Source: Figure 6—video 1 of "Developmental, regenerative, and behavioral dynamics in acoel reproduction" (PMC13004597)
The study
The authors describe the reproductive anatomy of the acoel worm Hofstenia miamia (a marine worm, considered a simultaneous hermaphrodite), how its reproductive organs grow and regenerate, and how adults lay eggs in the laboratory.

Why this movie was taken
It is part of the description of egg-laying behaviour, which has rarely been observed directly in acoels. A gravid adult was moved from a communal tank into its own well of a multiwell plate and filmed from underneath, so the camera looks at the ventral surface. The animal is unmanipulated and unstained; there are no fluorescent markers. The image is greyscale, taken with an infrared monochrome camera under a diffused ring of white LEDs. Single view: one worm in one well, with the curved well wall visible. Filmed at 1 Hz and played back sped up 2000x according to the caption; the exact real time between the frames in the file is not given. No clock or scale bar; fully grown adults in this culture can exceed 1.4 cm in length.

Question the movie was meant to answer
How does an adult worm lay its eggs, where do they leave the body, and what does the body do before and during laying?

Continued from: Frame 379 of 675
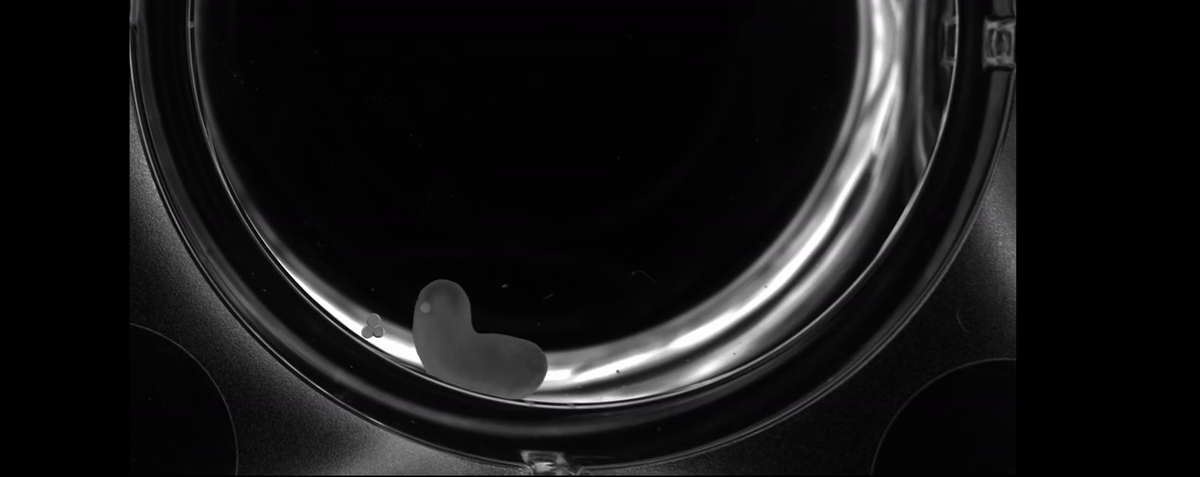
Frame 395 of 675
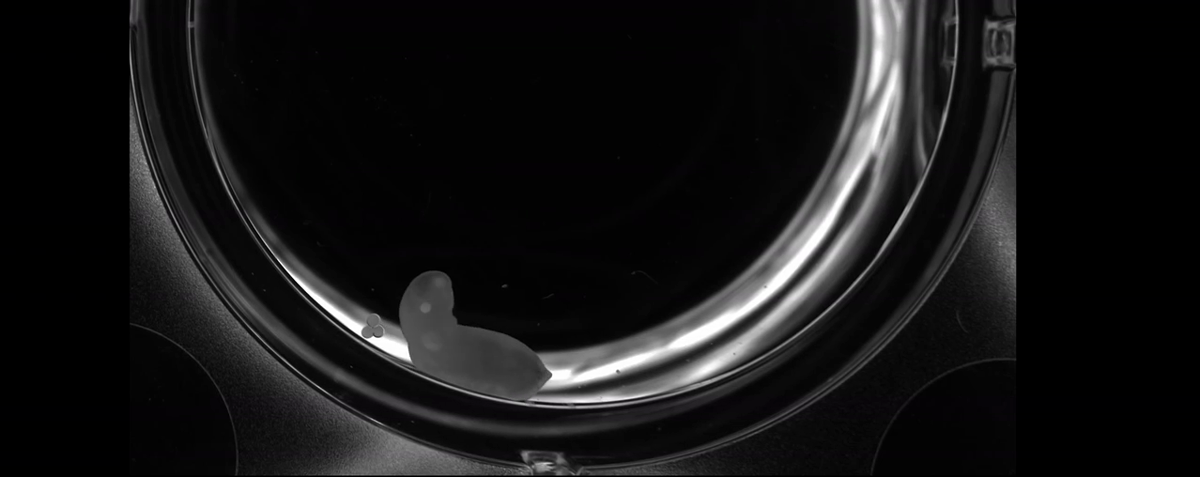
The worm is probably bringing a fifth egg to its mouth, though nothing has clearly been released. The head first lengthens over the first egg, which holds its place, with a dark arc at its tip and the tail fully rounded. A faint pale patch then appears in the neck. Late in the interval the flank facing open water puckers behind the head, the head narrows and the tail draws into a point. At that moment a small, blurred round patch appears near the head tip, clear of the first egg.

Body-wall and parenchymal muscles are probably squeezing the trunk and pushing a ripe egg headward. The tip patch lies at the inner edge of the dark tissue taken as the pharynx, which favours the oral route. It is still blurred, as an egg seen through tissue would be, so a sharp sphere that stays put is the test. The neck patch is harder to read as an egg in transit. It brightens into an elongated patch about twice an egg's length and shifts trunkward, not headward, as the tip patch appears. It could be another egg pushed back, or a fold or thinned tissue made by the contraction.

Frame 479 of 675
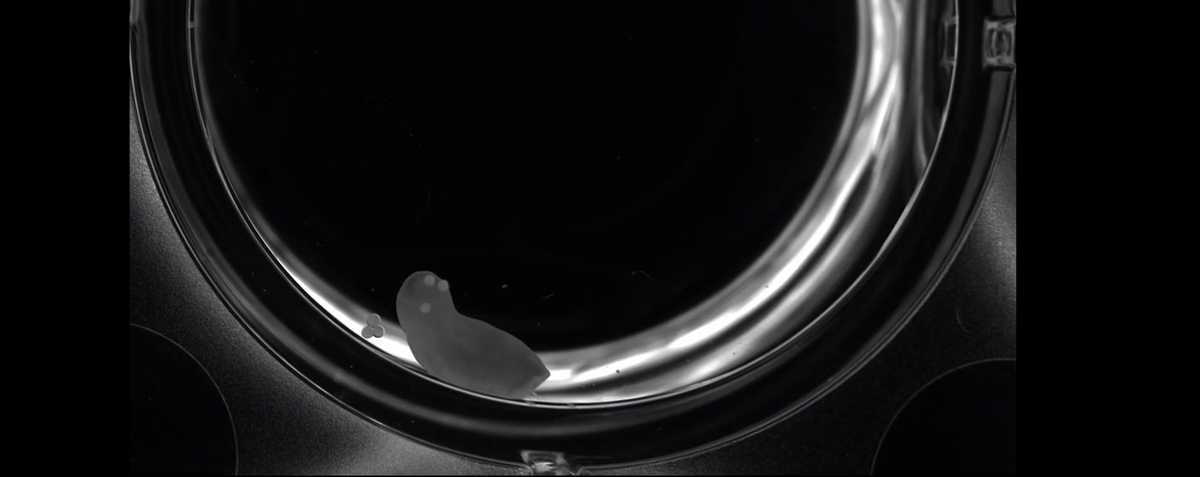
The worm has laid its fifth egg and a sixth. The blurred patch near the head tip sharpens within one step into a crisp sphere, which stays put while the head shortens and leaves it partly exposed at the edge. Later the worm stretches again with its tail rounding and the dark arc open, then contracts, the tail sharpens, and a second blurred patch appears inside the arc. It shifts slightly, clears into another sphere and also keeps its place. The two almost touch, forming a new cluster near the solitary first egg and away from the triplet.

The elongated patch in the neck vanishes as soon as the fifth egg sharpens, long before the sixth, and a fainter neck patch comes and goes with the sixth. So the neck patch goes with each contraction and gives little evidence of the next egg waiting; a fold or thinned tissue fits at least as well. Stretching then contracting probably lets the muscles press an egg into the pharynx. Blurred-to-sharp appearance near the tip again favours pharynx and mouth; no tear shows, but the opening remains unseen.

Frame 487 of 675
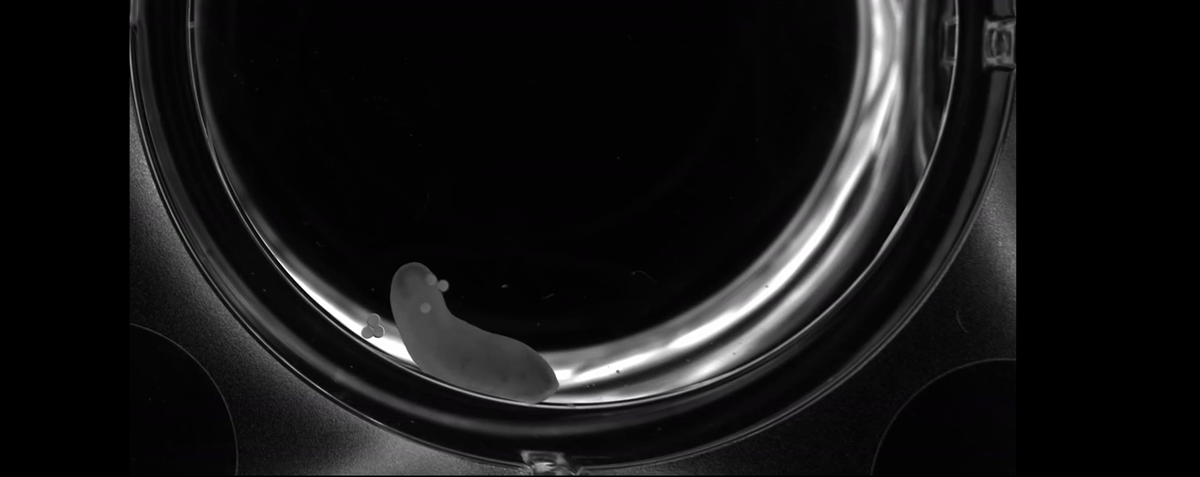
The worm lengthens and moves its head off the newest pair, confirming the sixth egg as laid; no seventh appears. The head edge first slips wallward across the pair, leaving one egg clear in the water and the other half covered, and then the head reaches forward into a narrower lobe. The pair, the solitary first egg and the triplet all keep their places, as expected if they are stuck to the floor.

The neck notch smooths out and the tail slides along the wall as its sharp point rounds off, fastest at the start. Thin pale strands between tail and wall also disappear then, so the tail may have been lightly attached and let go. Longitudinal fibres are probably relaxing while circular fibres squeeze the body longer. The dark arc taken as the pharynx now lies beyond the pair, toward the tip and wall side. It encloses only a diffuse pale area, as in earlier stretches, with no compact egg-like patch. The worm may be pausing or shifting its mouth to a fresh spot.

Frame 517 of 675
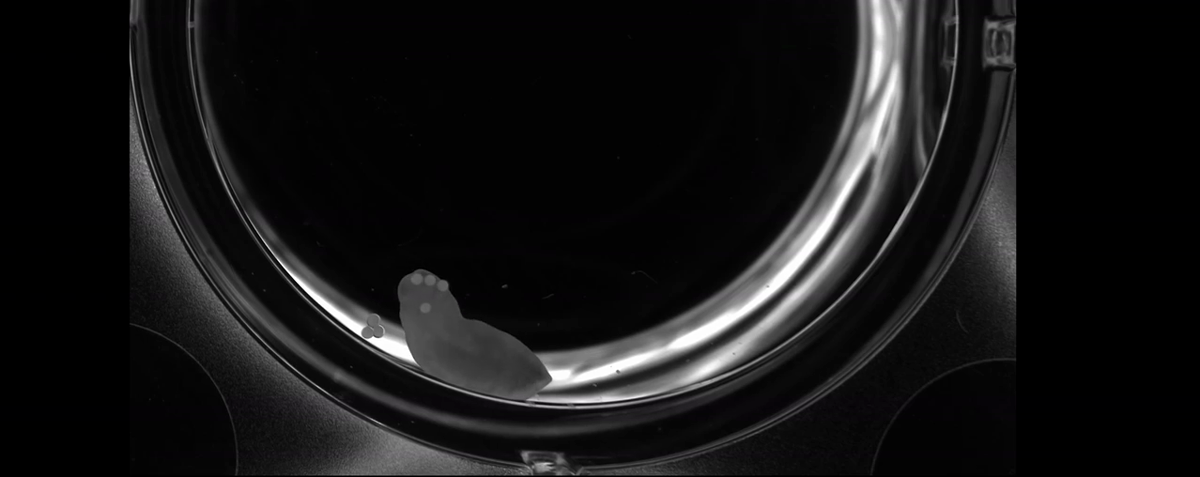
The worm lays a seventh egg, extending the newest pair into a short row near the head tip. As the body shortens, the open-water flank notches behind the head and the tail draws back to a point. A hazy pale patch then appears in the darker tissue taken as the pharynx, just beyond the pair. It first shifts slightly toward the sixth egg even as the head moves wallward, then sharpens into a sphere almost touching that egg and stays put while the head shortens around it. The early shift suggests an egg still inside or just emerging, then stuck to the floor.

The earlier forward reach therefore probably moved the mouth to a fresh spot. Longitudinal fibres probably shorten the trunk and help press ripe eggs headward. Faint pale patches in the neck, and later streaks in the foretrunk, could be further eggs or folds. The tip ends lobed around the row but shows no clear tear; this again favours the mouth, though the opening remains unseen.

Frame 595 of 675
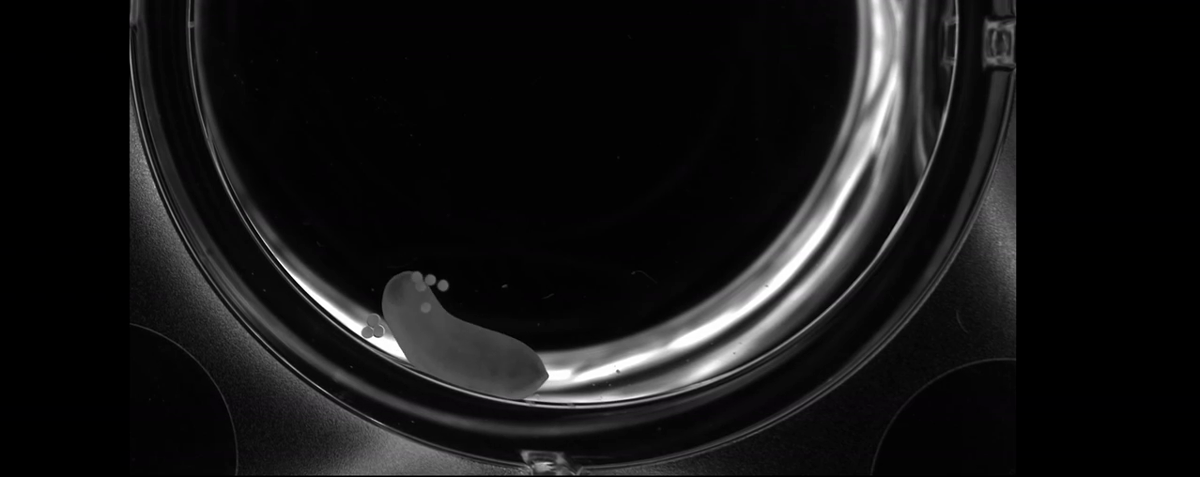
The worm has laid an eighth egg, turning the newest row of three into a compact cluster. It first relaxes into a longer, smoother shape with a blunt tail, and the dark head tissue taken as the pharynx lies to the wall side of the row. The head then narrows, the neck notch returns, the tail draws to a point and pale patches flash up in the neck and foretrunk. With that contraction a blurred patch appears on the trunk side of the row, against the sixth and seventh eggs, and clears into a sphere.

It keeps its place as the head slides wallward off much of the row, comes back to cover the whole cluster, and then slides wallward again, so it is very probably stuck to the floor. Longitudinal and circular fibres probably contract together in the laying phase, pressing the egg headward. Each time the head slides off, dark tissue lies near the tip, clear of the cluster. That fits a pharynx brought over the eggs for release and moved off afterward, though thicker contracted tissue could look alike. No tear shows, and the opening remains unseen.

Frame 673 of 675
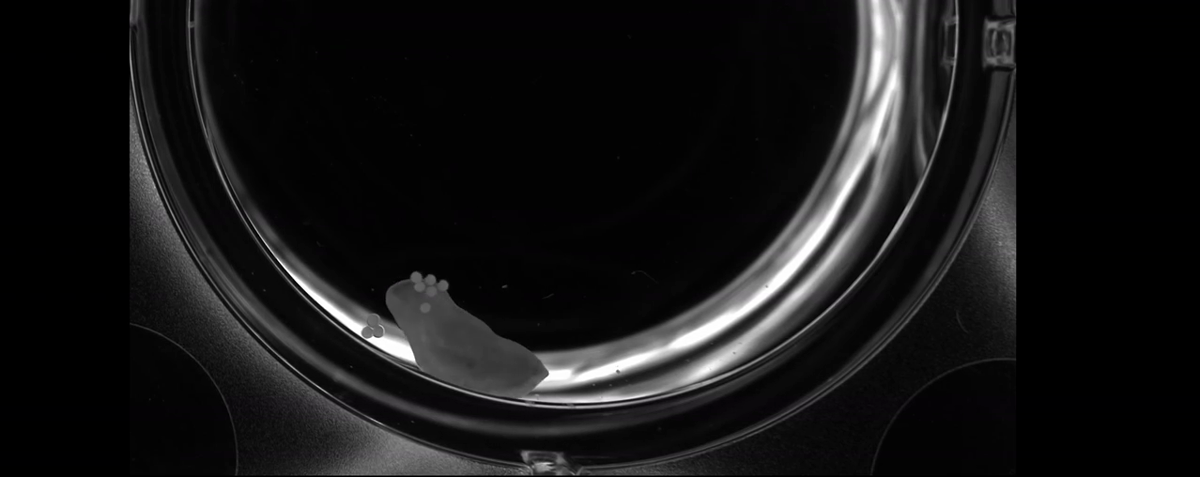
The worm lays a ninth egg, so its output now stands as a triplet, the solitary first egg and a compact cluster of five. The head first swings on and off the cluster: it stretches wallward, comes back over the eggs, then shortens and withdraws wallward once more, without laying. The body then bends sharply, the tail rounds off fully, and the head settles over the whole cluster, with dark arms of tissue on either side of a pale area just trunkward of the row. As the bend eases and the tail snaps back to a point, a bright elongated patch shows in the neck. At the same moment a blurred round patch appears between the dark arms, then clears into a sphere between the fifth, sixth and eighth eggs.

The new sphere stays put while the head stretches past the cluster and then pulls back wallward, so it is very probably stuck to the floor; the eighth egg holds too. The neck patch fades as the egg clears, as with the fifth egg, so it probably belongs to the contraction rather than to a waiting egg. Pale foretrunk streaks and a lumpy flank return afterward; these could be further eggs or folds. Repeated release under the head with no visible tear favours the mouth, but this view never shows the opening.

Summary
This gravid *Hofstenia* lays eggs singly from its front end, shaping its soft body with muscle while the trunk stays near the well wall. Longitudinal fibres probably shorten and bend it and circular fibres lengthen it. Together they probably press ripe eggs headward, although the opaque trunk hides that path.

No eggs are evident at frame 1. Nine follow, first visible near frames 25, 121, 187, 230, 395, 437, 497, 551 and 641. Most first show as a blurred patch under the head, then sharpen within a few frames. Between the fourth and fifth the head revisits the eggs repeatedly without adding any.

The eggs keep their places while the head sweeps over them, so they are probably stuck to the floor. They end as a triplet, a solitary egg and a cluster of five. Real intervals are unknown because the file's frame spacing is not given, and each image is held for about three file frames, so the moment of exit falls between images.

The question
The movie answers this partly. It clearly shows single eggs being left under the head. Blurred patches near the head tip shift by less than half an egg width, then sharpen into fixed spheres (395–403, 437–445, 497–505), and no tear is visible. This favours exit through the pharynx and mouth, but the opening is never resolved. A small rupture or another ventral opening remains possible; *Hofstenia*'s male gonopore lies just behind the mouth (PMC12592216), too close to tell apart here.

Layings from the second onward share a sequence. The worm first stretches or bends with the head settled over a site, usually with its tail extended or rounded and a dark arc, probably pharynx, at the head tip. It then contracts, the neck or flank notches, the tail draws in or sharpens, and pale patches show in the neck or foretrunk as the egg appears. The first egg also came with a shortened, notched head. Parts of the sequence also occur without an egg (101–107, 341, 611–619), so shortening alone is not a reliable signal. Afterward the head often withdraws, exposing the egg (203, 673).

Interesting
1. The worm returns to earlier sites and lays eggs in contact or nearly so, building two clusters (187–277, 395–673). It may sense its eggs by touch or chemistry; a preference for one spot or limited movement could also explain this. The clustering is clear, the cause uncertain. Remove or move eggs, or offer beads, and compare placement with chance.

2. Eggs stay fixed as the head passes over them, and the head often lingers there. Their coats may be adhesive, and the head may press them down. I am fairly sure of attachment, but not of pressing. Measure detachment force with and without head contact, and stain for secreted coat or gland material.

3. Pale patches in the neck or foretrunk appear with contraction around most layings (clearest at 121, 187, 229, 395 and 641) and vanish as the egg clears. They look like eggs queuing, but the one at 395 is about twice an egg's length, moves trunkward and is gone about 40 frames before the next egg. They may instead be folds or thinned tissue as muscle squeezes the trunk. Gaps between eggs run from about 40 to 100 frames, except for one of about 165 after the fourth, spent revisiting eggs. What sets that pause is unknown. Label oocytes or image through a transparent worm, then reversibly relax the muscles.

